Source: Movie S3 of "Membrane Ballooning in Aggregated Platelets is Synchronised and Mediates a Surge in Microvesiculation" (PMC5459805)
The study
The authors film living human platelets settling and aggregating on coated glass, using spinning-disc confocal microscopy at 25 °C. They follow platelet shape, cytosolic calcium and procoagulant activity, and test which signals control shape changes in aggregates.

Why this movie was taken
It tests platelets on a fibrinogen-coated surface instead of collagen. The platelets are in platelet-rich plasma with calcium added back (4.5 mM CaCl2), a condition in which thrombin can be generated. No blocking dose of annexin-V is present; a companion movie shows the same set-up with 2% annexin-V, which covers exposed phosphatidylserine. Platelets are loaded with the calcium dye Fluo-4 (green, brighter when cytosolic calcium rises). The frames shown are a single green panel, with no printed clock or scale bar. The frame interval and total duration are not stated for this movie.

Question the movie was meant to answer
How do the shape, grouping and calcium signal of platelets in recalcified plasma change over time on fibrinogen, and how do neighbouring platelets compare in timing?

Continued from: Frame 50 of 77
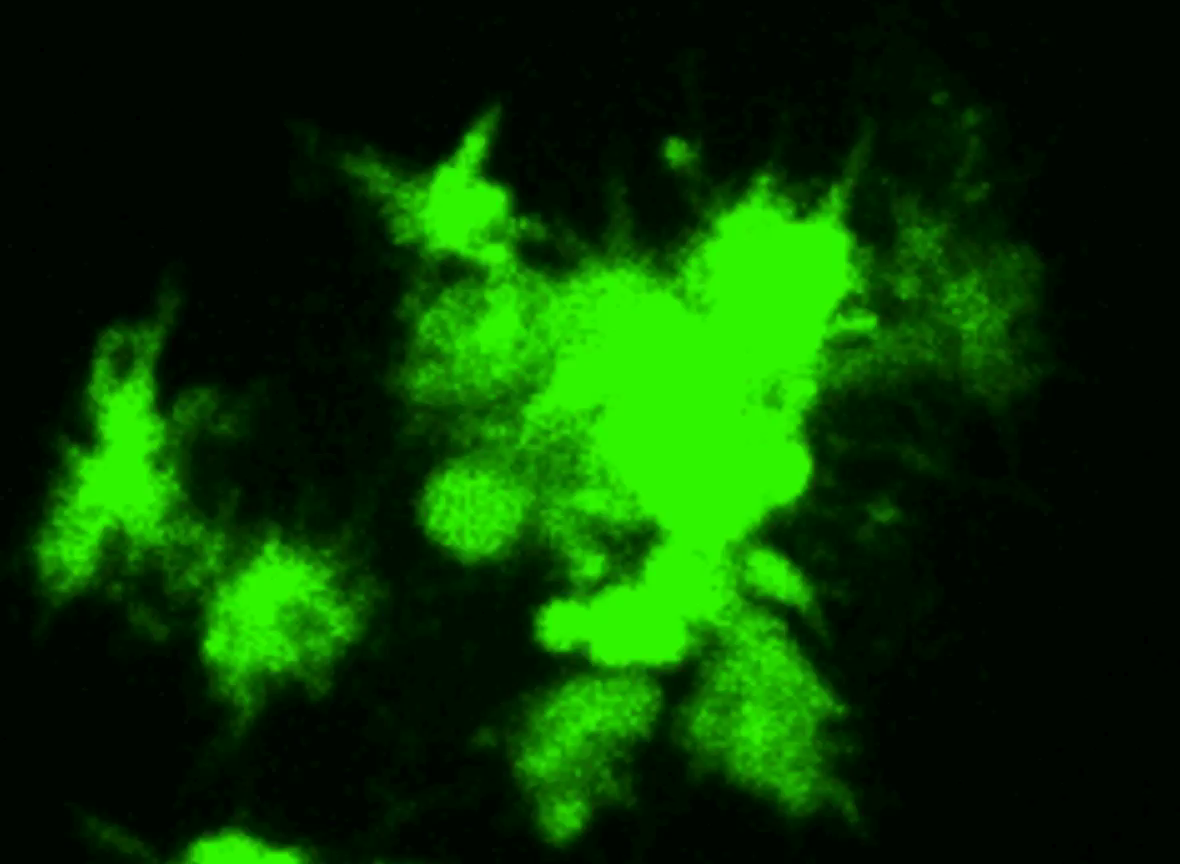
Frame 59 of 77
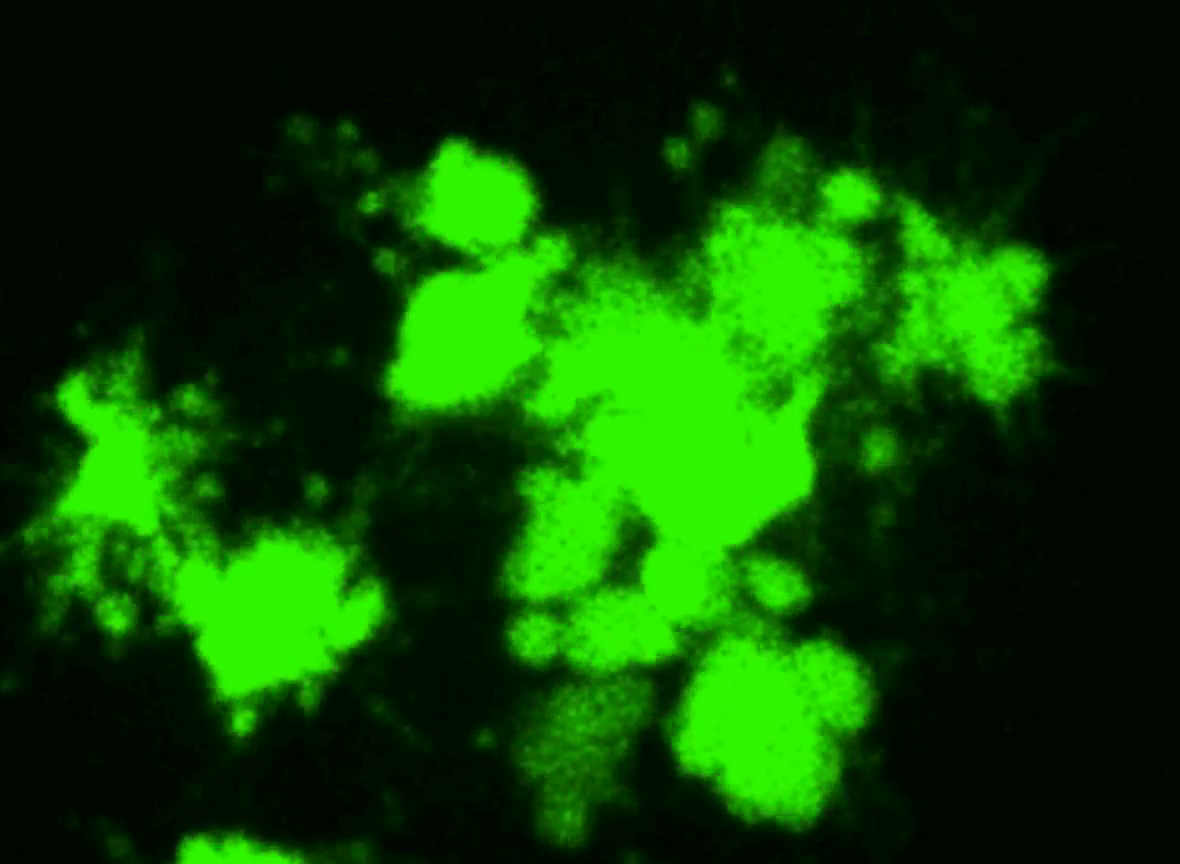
Conversion has now accelerated: several platelets, including ones that had recovered from every earlier spike, change within a few frames of each other. The upper-left star saturates with Fluo-4 and rounds up, while its filopodia give way to rows of beads, probably calcium-driven vesiculation of membrane freed from its actin core. The lower-right platelet jumps to saturation, stays there, loses its filopodia and inflates a side bleb. The lower-left platelet climbs more slowly before growing rounded lobes, the far-left one becomes beaded, and the cell at the cluster's upper left ramps up last into a smooth, saturated body. This closer timing fits a shared, rising agonist such as thrombin, perhaps amplified on exposed phosphatidylserine, though neither is measured.

The wedge-derived sphere fades out completely. A rounded body then appears near its place, and a similar one lies lower, against the cluster's lower end, so a fragment or small balloon was probably carried in and lodged there. The upper cluster cell finally dims, now with a round bleb. The lone upper-right platelet stays faded, without a new spike; its lower neighbour, still bearing filopodia, climbs steadily and is probably the next to hold high calcium.

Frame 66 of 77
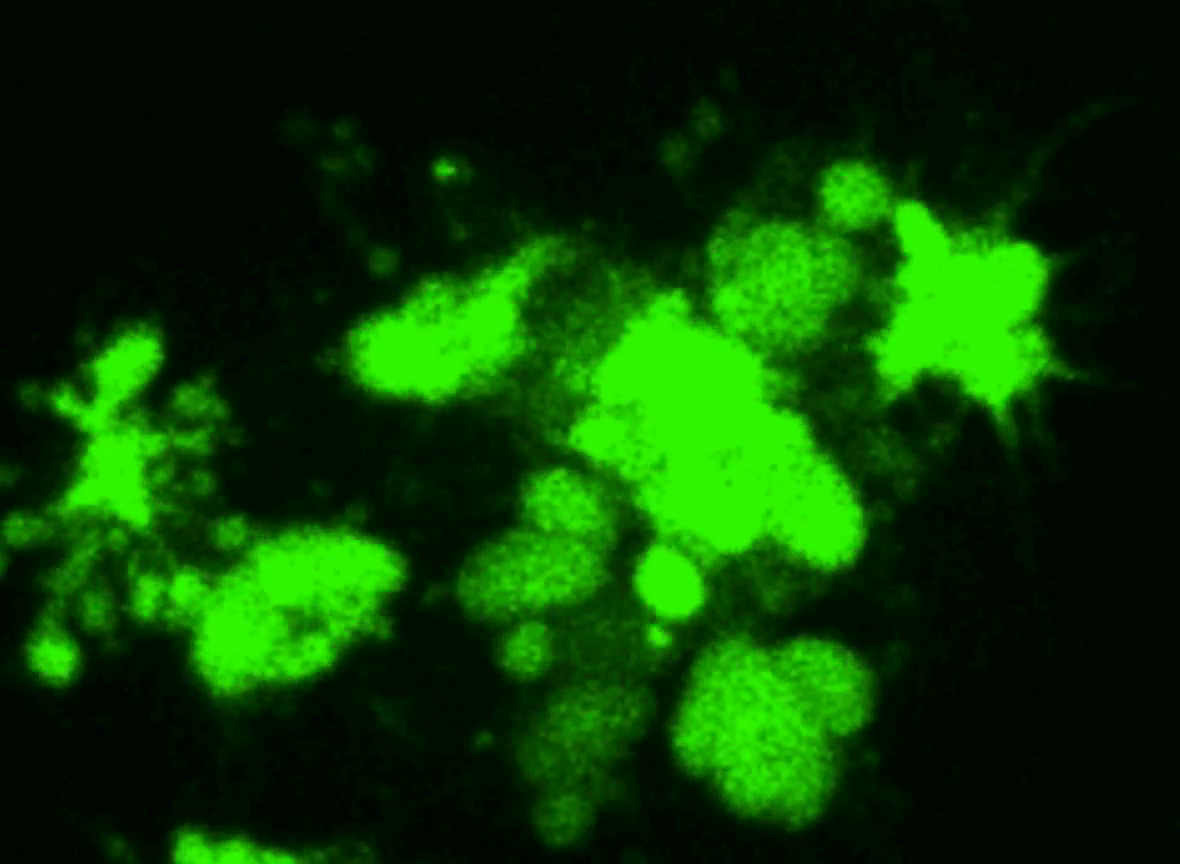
Some converted platelets are now losing their cytosolic dye, while others are still blebbing. The rounded upper-left platelet stays bright, then drops in one step to a dim disc of unchanged outline, and by the next frame only a speck remains. Its signal falls well below the level it kept between its more recent spikes, so rupture or sudden permeabilisation is more likely than calcium clearance, although detachment could finish the loss. The broad bulge that had inflated below the cluster also fades in one step to a faint haze, whereas the lower-right platelet keeps its smooth lobes and dims gradually. Platelets that converted at different times thus lose signal by different routes.

At the cluster's lower end, an angular edge inflates into a smooth bulge, and the sphere beneath separates from it. The spread margin of the upper central cell fades around a compact, saturated core. The far-left platelet's beads enlarge into small spheres, probably as membrane keeps vesiculating.

The lower neighbour of the faded upper-right platelet climbs to saturation and holds it with filopodia still extended. Its cortex is therefore still resisting, so high calcium again precedes any loss of shape.

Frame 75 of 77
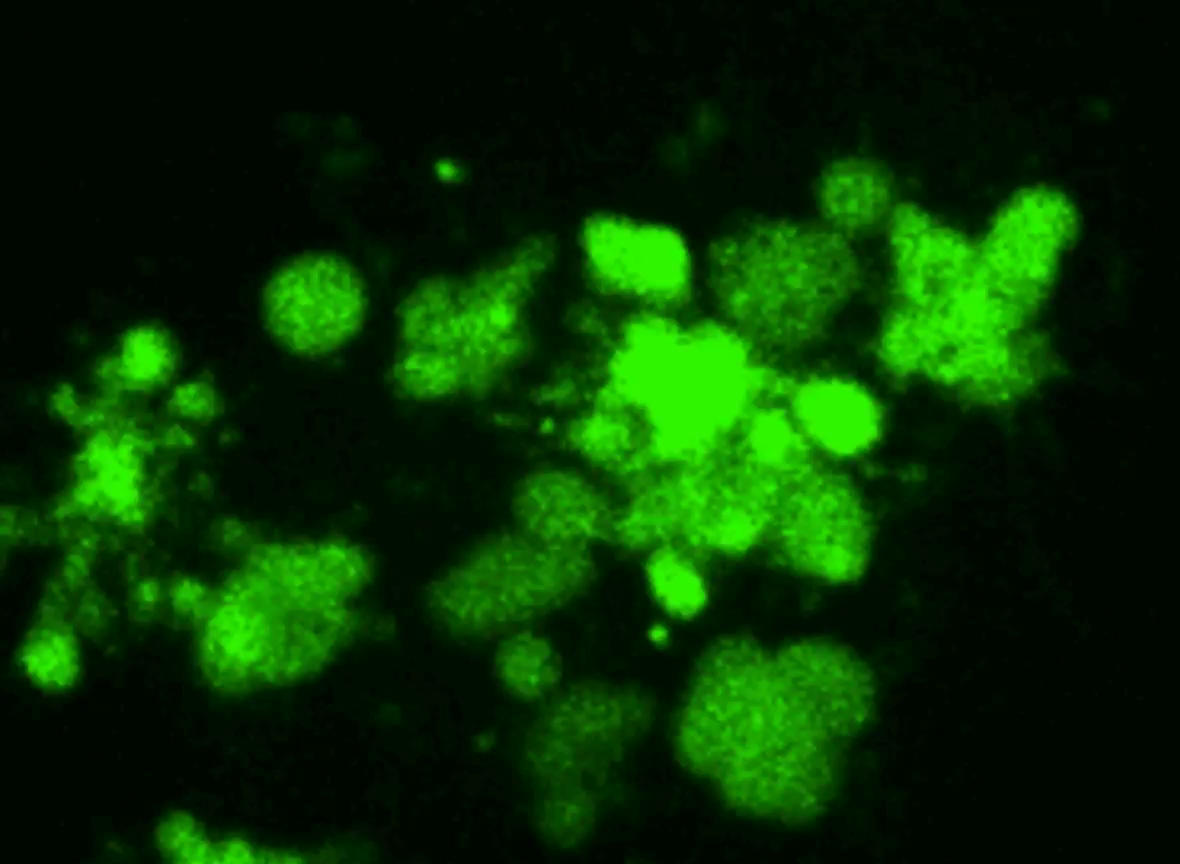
The last strongly stimulated platelets are now ballooning, while those that converted earlier fade without returning to spikes. The cell at the cluster's upper left rounds off one end, narrows the neck and releases a smooth sphere. The sphere keeps its size and much of its Fluo-4 after moving away, so its membrane probably resealed.

The upper central cell stays saturated as its spread margin breaks into beads and strands. A rod-like protrusion swells into a plump body above it, and a bud to its right grows into a sphere. Pressure is probably filling membrane released from the cortex, although overlap leaves the right bud's parent uncertain.

The neighbour below the faded upper-right platelet now loses its filopodia, extends a long blunt lobe and begins to dim, so it converts well after the cell beside it. The lower-right and lower-left platelets dim gradually with outlines intact, and most other unsaturated bodies dim at a similar pace. That shared decline fits bleaching or a focus change as well as slow dye leakage or falling calcium, but not rupture. Neighbours thus reach similar rounded or vesiculated states at different times; phosphatidylserine exposure remains inferred.

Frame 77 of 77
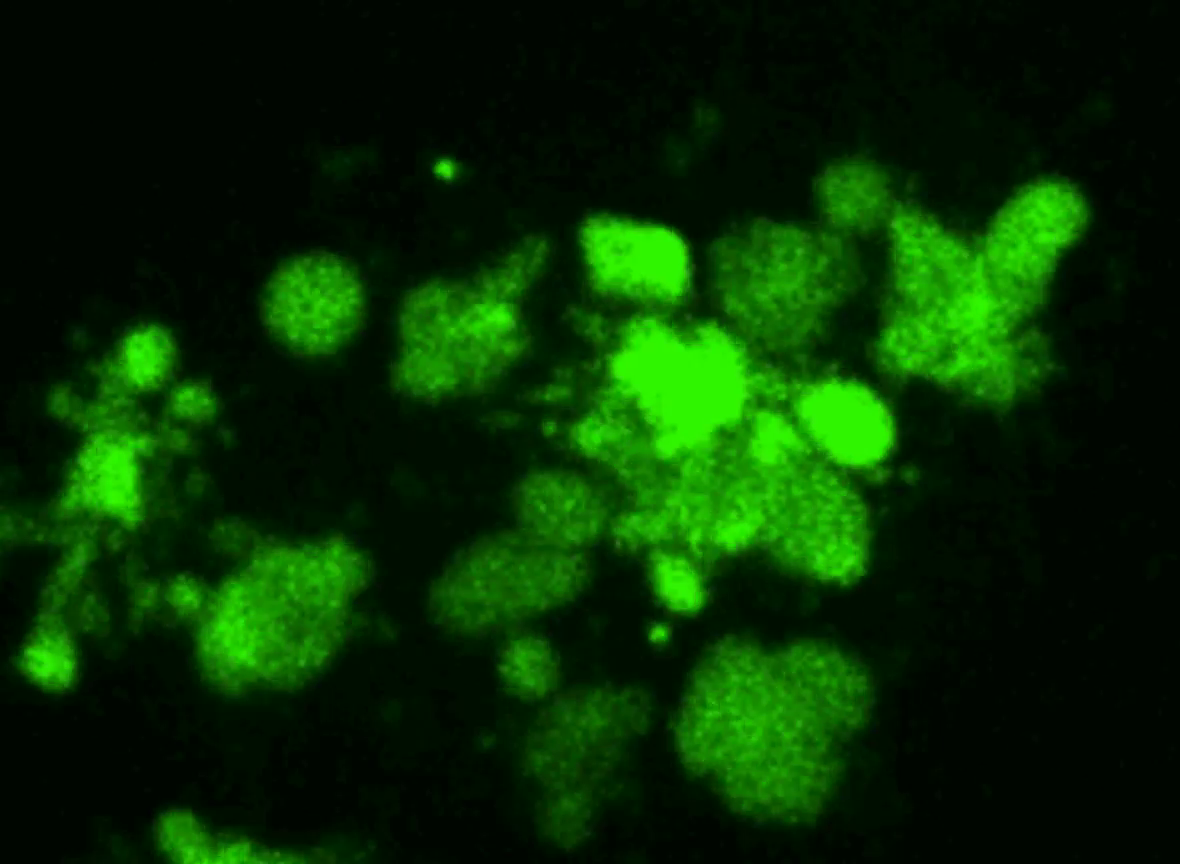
Ballooning is still running in a few platelets as the movie ends, while no cell visibly starts a new calcium spike. The bud on the right of the cluster swells by about a quarter in area and shifts slightly outward with Fluo-4 still saturated, as the saturated area of the upper central cell shrinks by about a sixth and becomes notched. If that cell is the bud's parent, pressure may be pushing cytosol into the bud, but falling calcium or dye loss in the core would look similar. The last right-hand platelet to convert, below the faded lone cell, reaches outward with a long, round-tipped lobe while its body dims a little, so its membrane is still yielding after its calcium signal has passed its peak.

The detached sphere, the lobed lower-right platelet and the beaded far-left one hold their shapes, fitting loss of active cytoskeletal remodelling. Over the movie, neighbours passed from mostly independent spikes to sustained calcium and then ballooning or vesiculation: a few alone at first, several close together later, then the last stragglers. That fits a shared rising agonist, probably thrombin, acting on cells with different thresholds.

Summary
Platelets grip fibrinogen through αIIbβ3, while calcium release and entry drive activation and cytoskeletal remodelling. Early on (frames 1–22), they fired mostly separate Fluo-4 spikes and recovered, and several formed filopodia. By frame 29, one member of a touching pair held a saturated signal, smoothed its margin and blebbed. It then dimmed (frame 36) and was gone by frame 45, when the wedge-shaped cell had ballooned. The lone upper-right platelet formed a blunt lobe and faded for good by frame 50; the platelet just below it kept spiking, then held high calcium and formed its own lobe (frames 59–77). Between about frames 52 and 59 several platelets held high calcium together, lost filopodia and formed lobes, balloons or beads. By frame 77 most were rounded, lobed or vesiculated, many fading. Other work describes the same passage from spikes to sustained calcium in thrombin-stimulated platelets that become procoagulant (PMC8608364). Sustained calcium probably loosened membrane from cortex, and thrombin made in the plasma probably raised the shared stimulus; neither was measured. Frame intervals are unknown.

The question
Partly. Shape and calcium are answered clearly: spiky, intermittently signalling platelets (frames 22 and 45) become sustained-calcium cells and then smooth balloons, lobes or beads (frames 59 and 77). Timing is also clear in order, though not in seconds. Most neighbours spiked out of step and converted individually (frames 22–45), with conversions bunching later (frames 52–59). The exception is a neighbouring pair on the cluster's left flank, which peaked together four times (frames 3, 5, 9 and 14) and yet converted about twenty frames apart. Grouping is less clear: a central cluster persists and becomes crowded with rounded bodies, but dim cells may have been present unseen, and I saw no convincing contraction into a tighter aggregate. In the paper's other fibrinogen-like movie (Movie S4, probably the annexin-V companion, judged without its legend), platelets spread broadly and the cells followed kept spiking for about 20 minutes with no comparable ballooning. That fits a role for exposed phosphatidylserine, but without thrombin or phosphatidylserine markers the cause and procoagulant state remain inferred.

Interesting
First, dye may be lost in two ways. The rounded upper-left platelet dropped abruptly and nearly vanished (frames 64–66), whereas the lower-right one faded with its lobes intact (frames 59–77). The first suggests rupture. The second could be slow leakage or calcium decline, but most unsaturated bodies lost a similar share of signal late on, so bleaching or focus may contribute. Confidence is moderate for the abrupt loss and low for the slow one; an impermeant dye, a membrane label and a calcium-insensitive cytosolic dye would test it.

Second, membrane remodels differently between cells. The far-left platelet became beaded, while the lower-right one formed broad lobes (frames 59–77). Residual actin or adhesion along projections may favour beading. The difference is clear, the cause speculative; actin and membrane imaging with calpain or actomyosin inhibitors could test it.

Third, high calcium can precede ballooning. The upper cluster cell stayed saturated with filopodia through frames 38–50, then blebbed by 59; the right-hand cell below the lone platelet repeated this (frames 63–72). Cortex failure may need time or a second signal. Confidence is moderate, because saturation hides calcium level; a low-affinity calcium dye with timed ionophore and lactadherin would test it.

